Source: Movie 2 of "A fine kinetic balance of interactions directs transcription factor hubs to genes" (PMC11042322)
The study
The authors use live light-sheet imaging, single-molecule tracking and genomics in early Drosophila embryos to study how the transcription factor Zelda and its local accumulations (hubs) find target genes. They compare normal Zelda with mutant forms.

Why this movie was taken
It is example data for measuring how long single molecules stay bound to chromatin. Three panels, left to right: His2B (a histone, used as control for photobleaching and chromatin motion), ZLD (wild-type Zelda) and ZF5 (Zelda with two zinc-binding cysteines of its fifth zinc finger changed to serines, which earlier in vitro work showed stops it recognising its usual DNA motif). Each protein is tagged with the photoswitchable fluorophore mEos3.2; 405 nm light switches molecules on and 561 nm excites them. Signal appears dark on a light background. Exposure is 500 ms, which blurs fast-moving molecules so that mainly still or slow ones appear as spots. The printed clock runs from 0.0 to 34.0 s. Scale bar 2 µm. The nuclear cycle shown is not stated.

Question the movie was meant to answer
How long do individual spots persist in each panel, and do the three proteins differ?

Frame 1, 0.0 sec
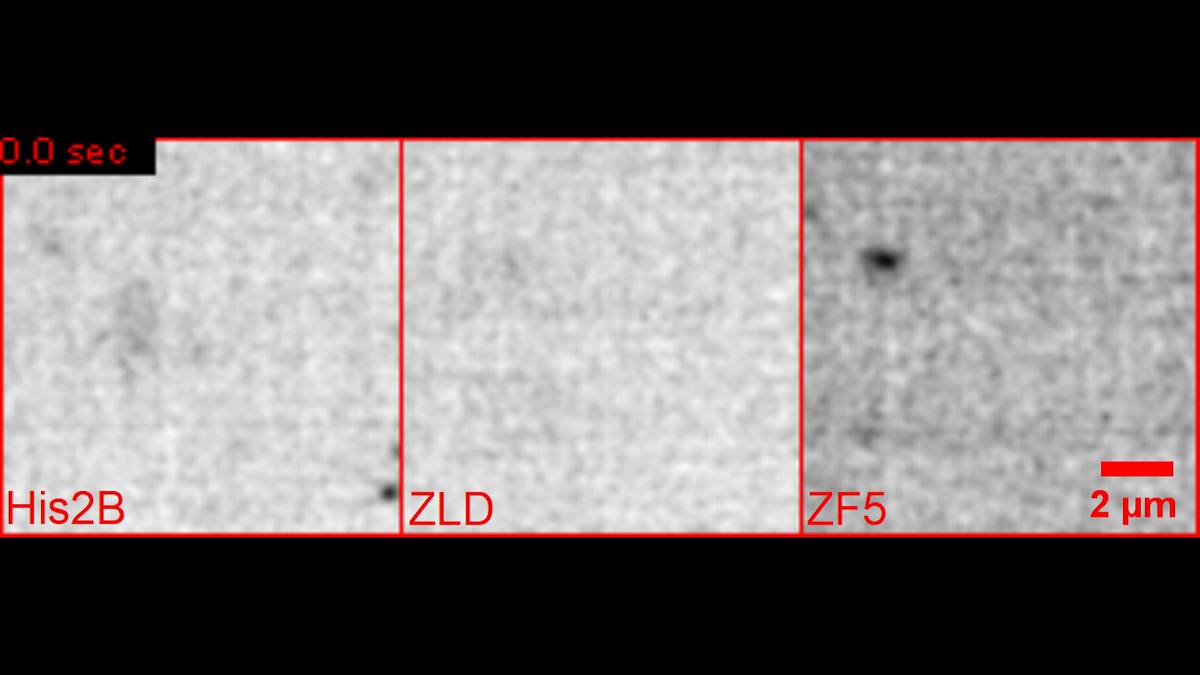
Zelda is the pioneer factor that opens chromatin for the first wave of zygotic transcription in the Drosophila embryo. Its C-terminal zinc fingers read a short DNA motif, while its long disordered regions are thought to help it gather in hubs. Nuclei cycle within minutes at this stage, so Zelda must find its sites quickly, and other work suggests it does so through brief, repeated binding lasting seconds. Histone H2B, built into nucleosomes, stays put far longer, so loss of its spots should mainly report bleaching and chromatin movement out of focus. ZF5 tests what binding remains when motif recognition is broken: nonspecific DNA contacts, or retention through protein interactions.

At the start, very few molecules are both switched on and immobile. His2B has one compact spot near the panel's edge, probably a nucleosomal histone, plus a faint smear that could be a moving or out-of-focus molecule. ZLD has no clear spot, so no wild-type molecule is detectably held at this instant. ZF5 has one strong, slightly elongated spot, so a mutant molecule can apparently be slowed for about half a second, perhaps while shifting a little. The greyer ZF5 background may be blurred mobile protein or just display scaling. One exposure cannot give a residence time.

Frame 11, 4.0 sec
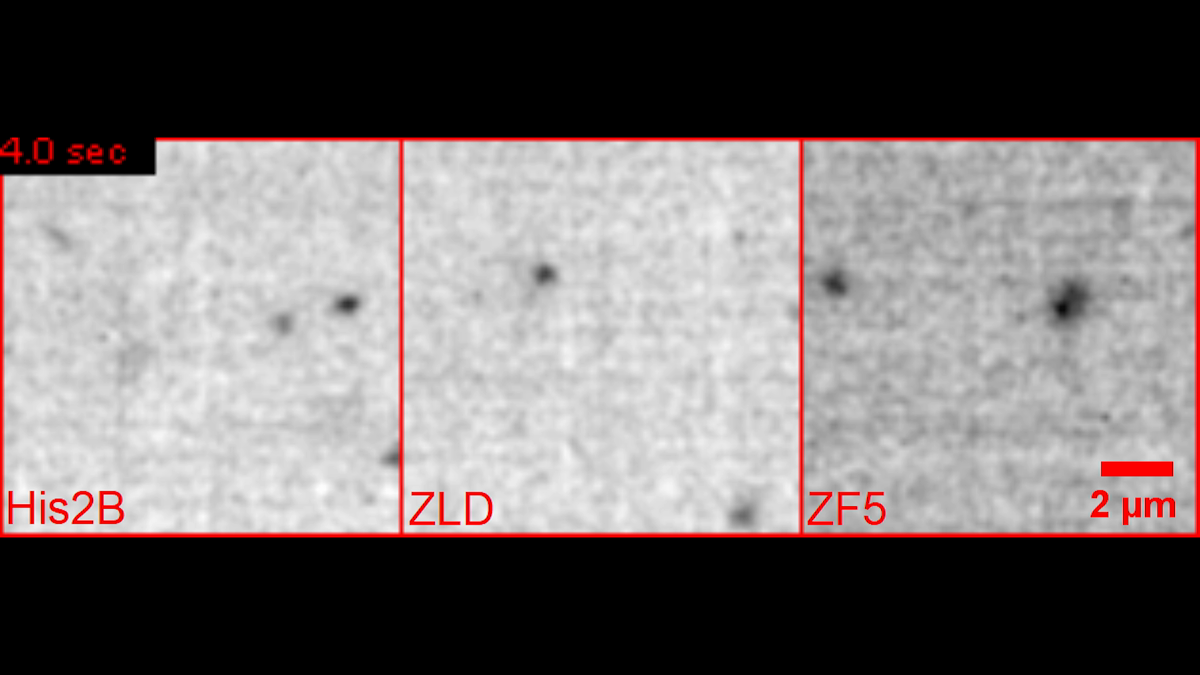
Histone H2B stays locked in chromatin while both Zelda forms turn over or move, which fits nucleosomes being held far more stably than a searching transcription factor. The His2B edge signal is really two molecules, not one as I said: one stays put until about 2.0 s and is gone at 2.5 s, the other lasts to 4.0 s. A third appears by 2.0 s and keeps its place for at least 2 s, so the 2.0 s loss may be bleaching or focus drift rather than release.

Wild-type Zelda now appears as a faint smear at 1.5 s and a tailed, shifting signal at 2.0–2.5 s. A signal then recurs within about 0.2 µm: diffuse at 3.0 s, barely detectable at 3.5 s and compact only at 4.0 s. This could be one molecule slowing onto chromatin, or separate visits to one place, so it is not a clean 1 s hold.

ZF5's first compact spots each last one sampled frame, at scattered places. Smeared signal near the bottom recurs from 1.0 to 2.5 s, perhaps a mutant weakly retained while wandering. These few molecules cannot yet separate ZLD from ZF5.

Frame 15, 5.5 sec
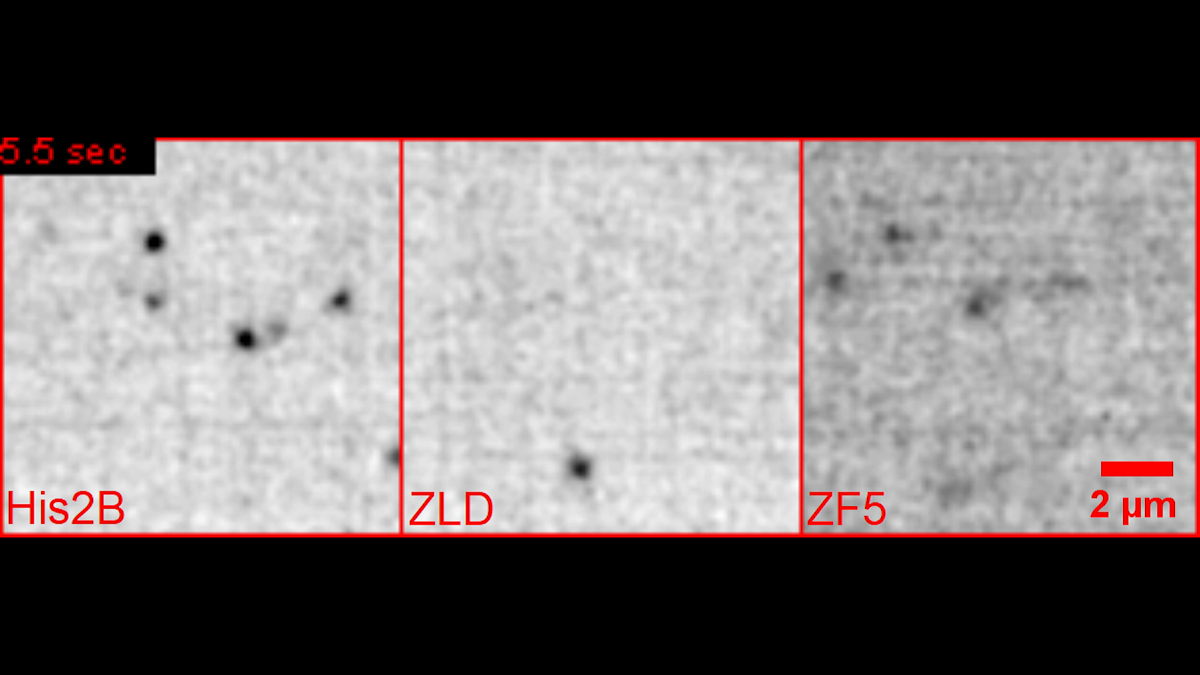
Histone H2B stays anchored in nucleosomes. The edge molecule is still there, the third molecule has moved only about 0.2 µm, consistent with chromatin motion or localisation error, and one that appears at 4.5 s holds its place to 5.5 s. Other molecules appear at 5.0 and 5.5 s, probably freshly photoswitched, although entry into focus would look the same.

Wild-type Zelda turns over faster here. The molecule held at 3.0–4.0 s is gone at 4.5 s, and a faint spot returns at nearly the same place at 5.0 s, then vanishes. mEos3.2 blinking, brief focus loss, or a second molecule visiting the site could explain this, so the 4.5 s gap is not proof of release. Another Zelda molecule appears elsewhere at 5.5 s.

One ZF5 molecule keeps its place from 4.0 to 5.5 s, fading at the end, so ZF5 spots are not all single-frame as the first three were. Losing motif recognition evidently does not prevent retention for over a second, perhaps through nonspecific DNA contacts or protein partners. The brighter ZF5 signal spreads, resolves into two spots at 5.0 s and then fades to a smear, which suggests more than one weakly held molecule.

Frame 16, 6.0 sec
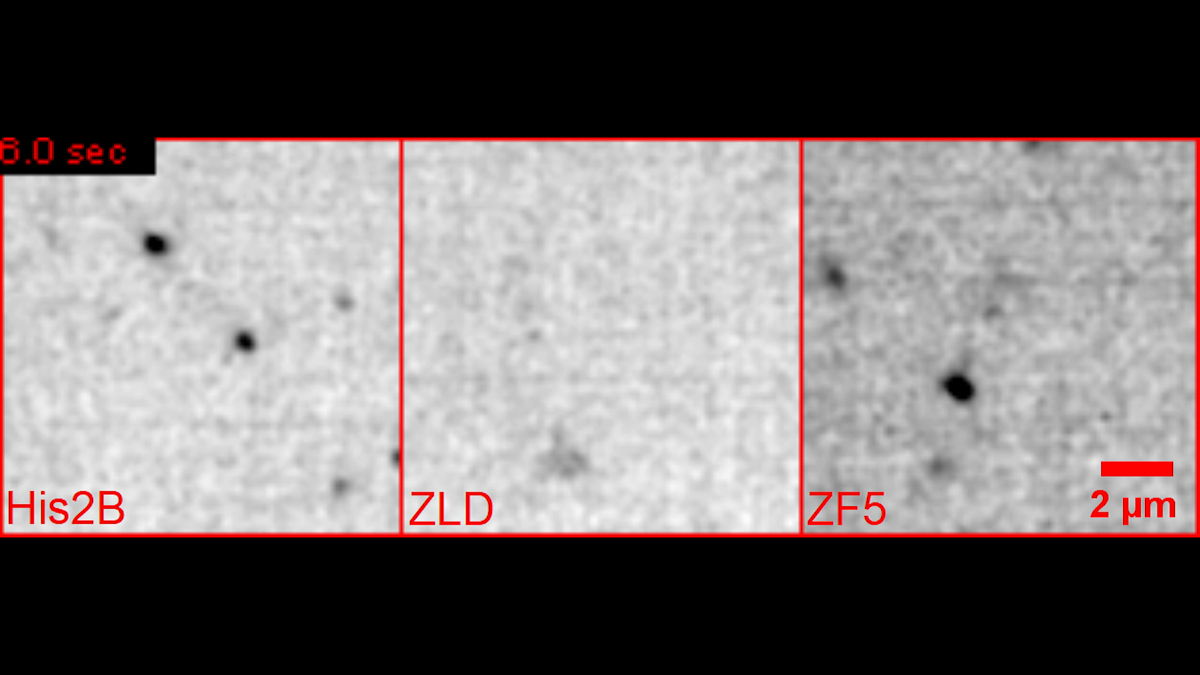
Wild-type Zelda seems to lose its hold on chromatin within one sampled interval, while histone H2B stays anchored. The Zelda molecule that was compact at 5.5 s is only a faint, spread-out smear at nearly the same place at 6.0 s. Blinking or bleaching alone would dim a spot without spreading it, so the molecule has probably begun to move or slipped out of focus. A second, mobile molecule could look the same.

The two strongest His2B molecules shift by less than about 0.1 µm, so chromatin itself is nearly still. Other His2B spots dim or vanish without visible displacement, as expected from bleaching, blinking or slight focus change.

A very strong ZF5 spot appears where none was visible before. It could be a newly photoswitched molecule already held, one just captured, or several close together; its slight elongation favours some movement or more than one molecule. Another, dimmer ZF5 molecule is still within about 0.2 µm of where it was at 4.0 s. It has been visible in five sampled frames in a row, so a mutant that cannot read the motif can be retained for at least 2.0 s.

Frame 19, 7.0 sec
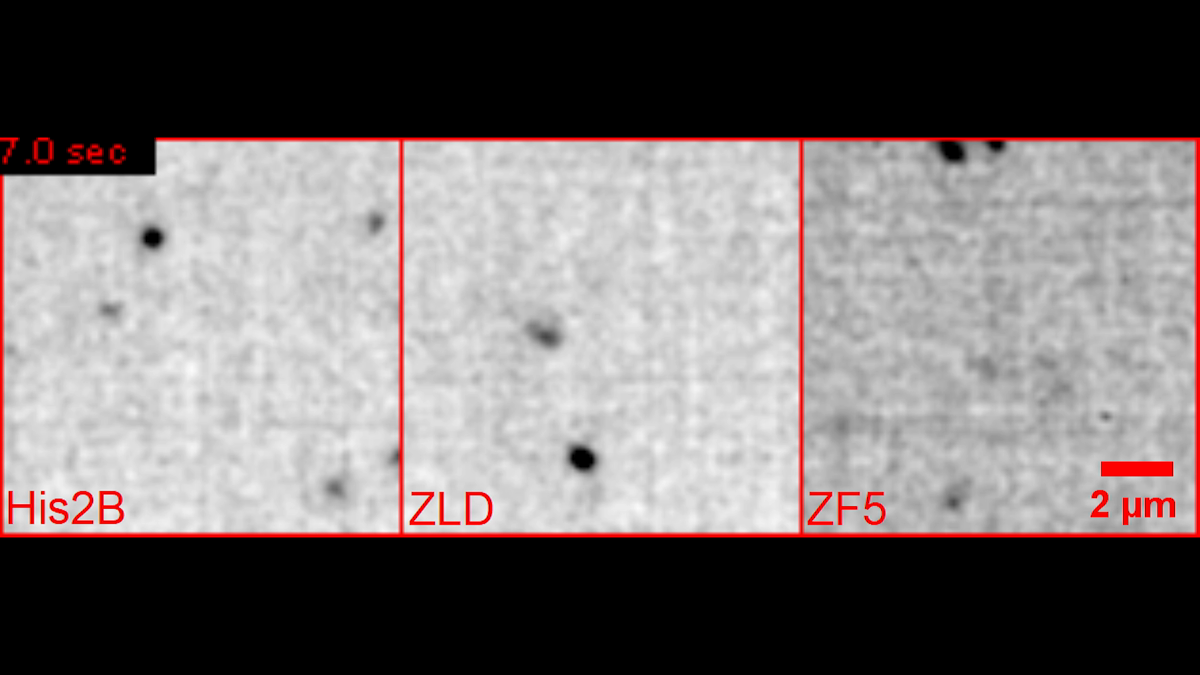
Both Zelda forms are exchanging molecules within half a second, while several histone H2B molecules hold their places. The strong ZF5 molecule of 6.0 s is only a weak smear near the same site at 6.5 s and gone by 7.0 s. The ZF5 signal near the panel's left edge, compact for the previous 2 s, spreads into a branched smear over a micrometre long before disappearing, more like molecules moving during the exposure than one simply bleaching. Two new strong ZF5 spots then appear elsewhere, so mutant molecules are still briefly slowed. A tiny ZF5 dot that never moves is smaller than a molecule's blur and probably a camera artefact, not long binding.

Wild-type Zelda goes from no clear spot at 6.5 s to one compact, probably bound molecule and one dimmer, elongated, probably shifting one at 7.0 s. The compact one lies only about 0.3 µm from the molecule lost after 5.5 s, so it may be that molecule back from a dark state or rebound nearby; fresh photoswitching or capture could also explain either.

One strong His2B molecule persists, drifting under 0.2 µm. The other dims near its place, then vanishes, as expected from bleaching or focus loss, so disappearance alone cannot be read as unbinding.

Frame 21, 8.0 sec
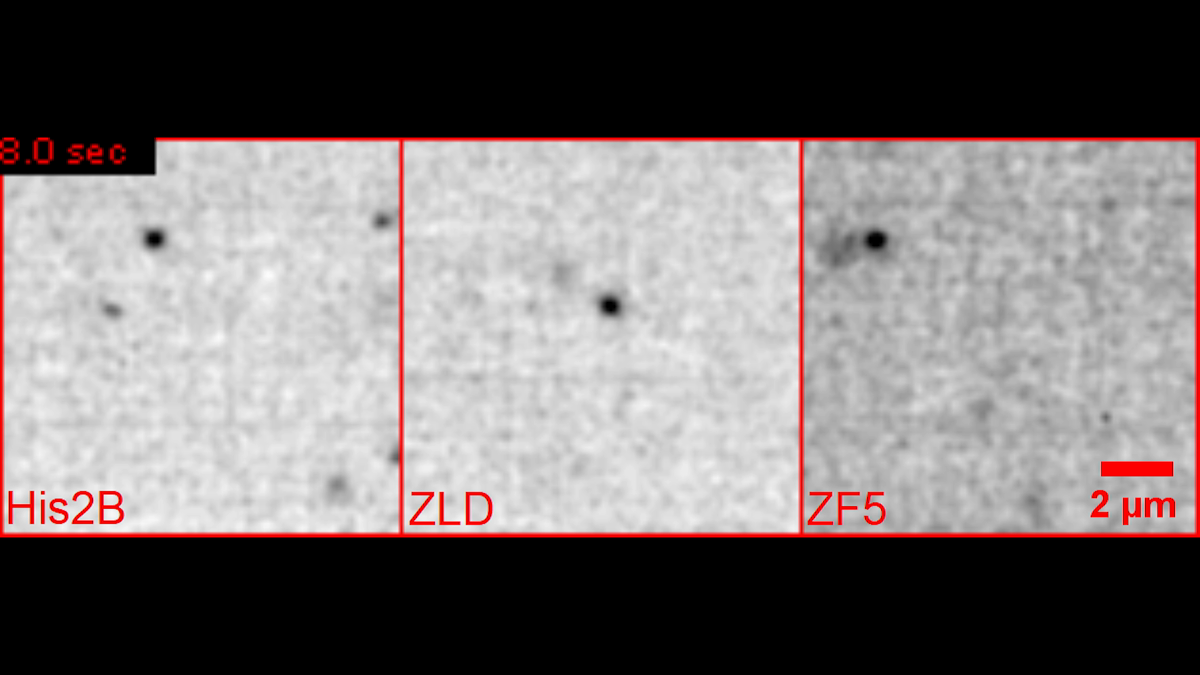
Histone H2B now shows the clearest contrast with Zelda: five His2B molecules hold their places for the whole second, most within about 0.1 µm and one shifting about 0.2 µm, as expected for histones carried by slowly moving chromatin.

Wild-type Zelda keeps exchanging or moving. The compact molecule of 7.0 s is dimmer, spread and shifted about 0.25 µm at 7.5 s, then gone, so it probably loosened its hold rather than simply bleached, though focus drift could contribute. The elongated Zelda signal appears about 1 µm away at 7.5 s, still blurred, which fits one molecule wandering or two different ones. The compact Zelda spot at 8.0 s is a fresh capture or a newly switched-on, already bound molecule.

ZF5's two strong spots are gone by 7.5 s; lying at the panel edge, they may have left the field. A compact ZF5 spot seen only at 7.5 s, then another elsewhere at 8.0 s beside a smear, again suggest brief slowing. One second of ZLD and ZF5 looks alike; only many tracks could separate them.

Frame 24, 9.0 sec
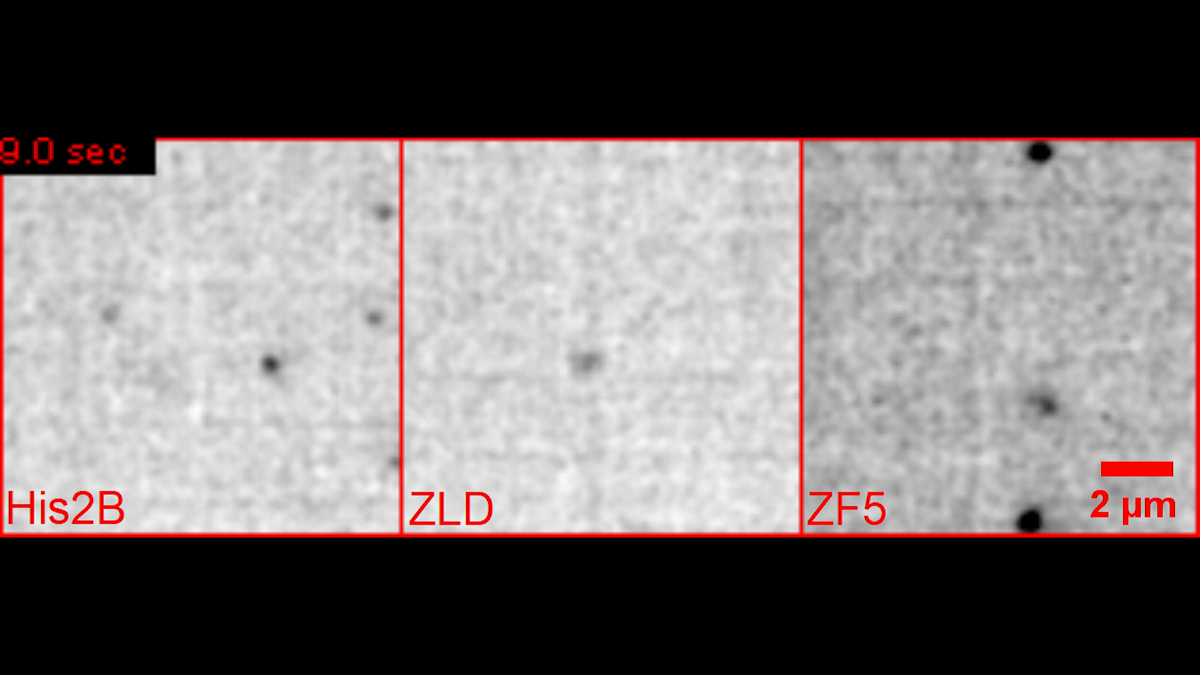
ZF5 molecules can still be slowed without motif recognition, but most are held only briefly. The compact ZF5 molecule of 8.0 s is gone by 8.5 s, when about six others appear, most likely a burst of photoswitching rather than a sudden rise in binding. One at the lower edge stays within about 0.1 µm through 9.0 s, so it is probably retained on chromatin. Another has a tail, and the nearest signal half a second later, still smeared, lies about 1.3 µm away, which fits one wandering molecule or two different ones.

The compact wild-type Zelda molecule also vanishes by 8.5 s without a visible smear, so release, bleaching and blinking cannot be told apart. The faint, broad Zelda signal at 9.0 s, about 1.7 µm away, is probably a mobile molecule.

The strongest His2B molecule stays put and bright until 8.5 s, then disappears in one step, as single-fluorophore bleaching or blinking would produce. Three other histones persist, drifting about 0.2 µm or less, and two new compact ones appear.

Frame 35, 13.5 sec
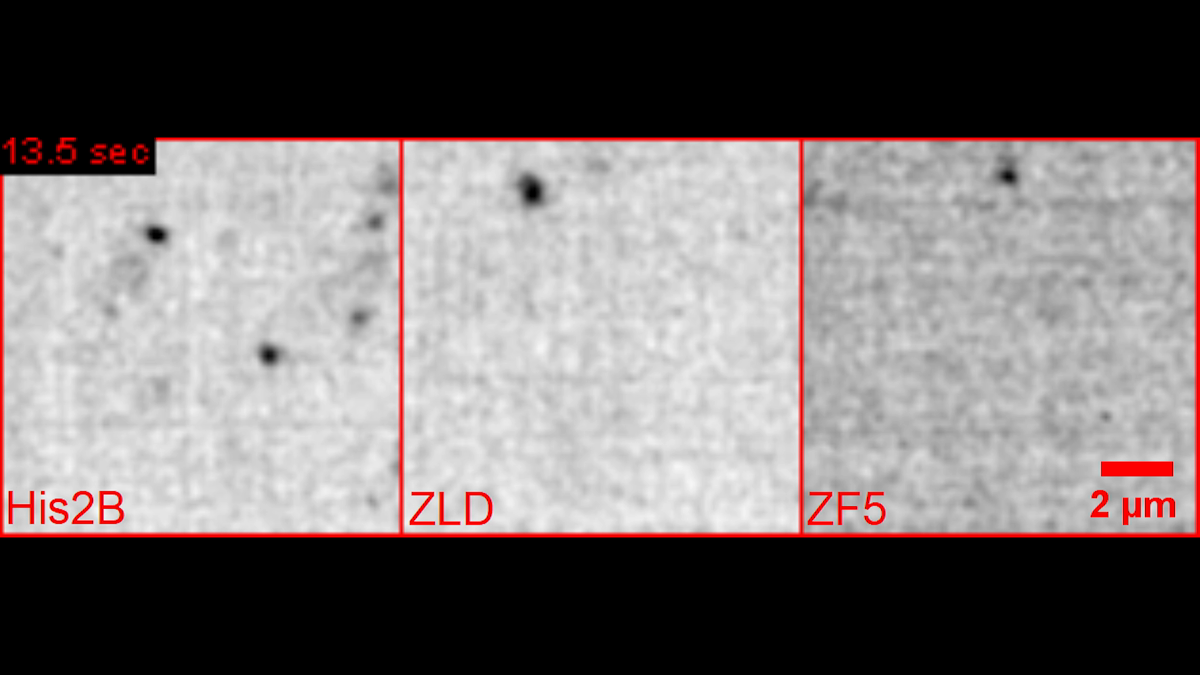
Histone H2B stays in nucleosomes while its fluorophore goes dark and returns, so missing signal is not release. A strong His2B molecule seen at 10.5–11.5 s is missing from 12.0 to 13.0 s, then back within about 0.1 µm at 13.5 s, most simply mEos3.2 blinking. The histone lost after 9.5 s likewise probably reappears, about 0.3 µm away, though switching on of a neighbour could look the same. Linking spots across short gaps therefore matters for residence times.

ZF5 again moves between wandering and brief retention. The lower-edge mutant molecule is held through 9.5 s, at least 1 s, but by 10.0 s it has blurred, suggesting a loosened hold. Another signal stays smeared from 10.0 to 11.0 s; a compact spot then holds within about 0.2 µm at 12.0–12.5 s, over 1 µm away, either the same molecule captured or a different one.

Wild-type Zelda gives one compact molecule at 9.5 s only, and another that is faint at 11.0 s, strong at 11.5 s and gone at 12.0 s. A dim, probably bound one keeps its place at 12.0–12.5 s. A last one is faint at 13.0 s and strong, slightly elongated, in place at 13.5 s, so it was slowing or switching on over that half-second.

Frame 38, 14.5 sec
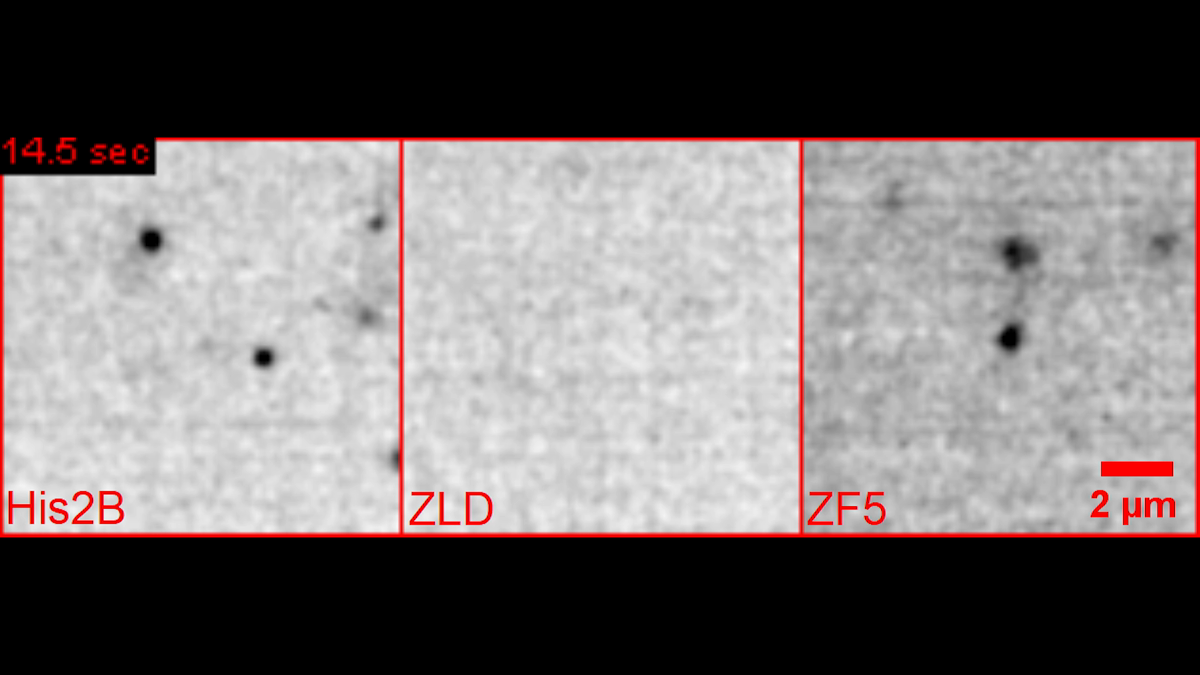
Wild-type Zelda loses its only visible molecule within half a second, while four histone H2B molecules stay in chromatin throughout. The strong Zelda molecule of 13.5 s is undetectable at 14.0 and 14.5 s, with no clear smear left behind. Fast release, bleaching and blinking therefore all remain possible, and an empty panel does not mean Zelda is unbound, since only switched-on molecules show.

The histones drift only about 0.2 µm or less, and not all in the same direction, so local chromatin motion and localisation error fit better than a shift of the whole nucleus.

ZF5 also loses its compact molecule by 14.0 s, leaving only a faint smear elsewhere, probably a mobile molecule. Two strong ZF5 signals and dimmer ones then appear together at 14.5 s, again more likely fresh photoswitching than sudden binding. The compact one is probably retained; its neighbour's side lobe suggests movement during exposure or two molecules close together.

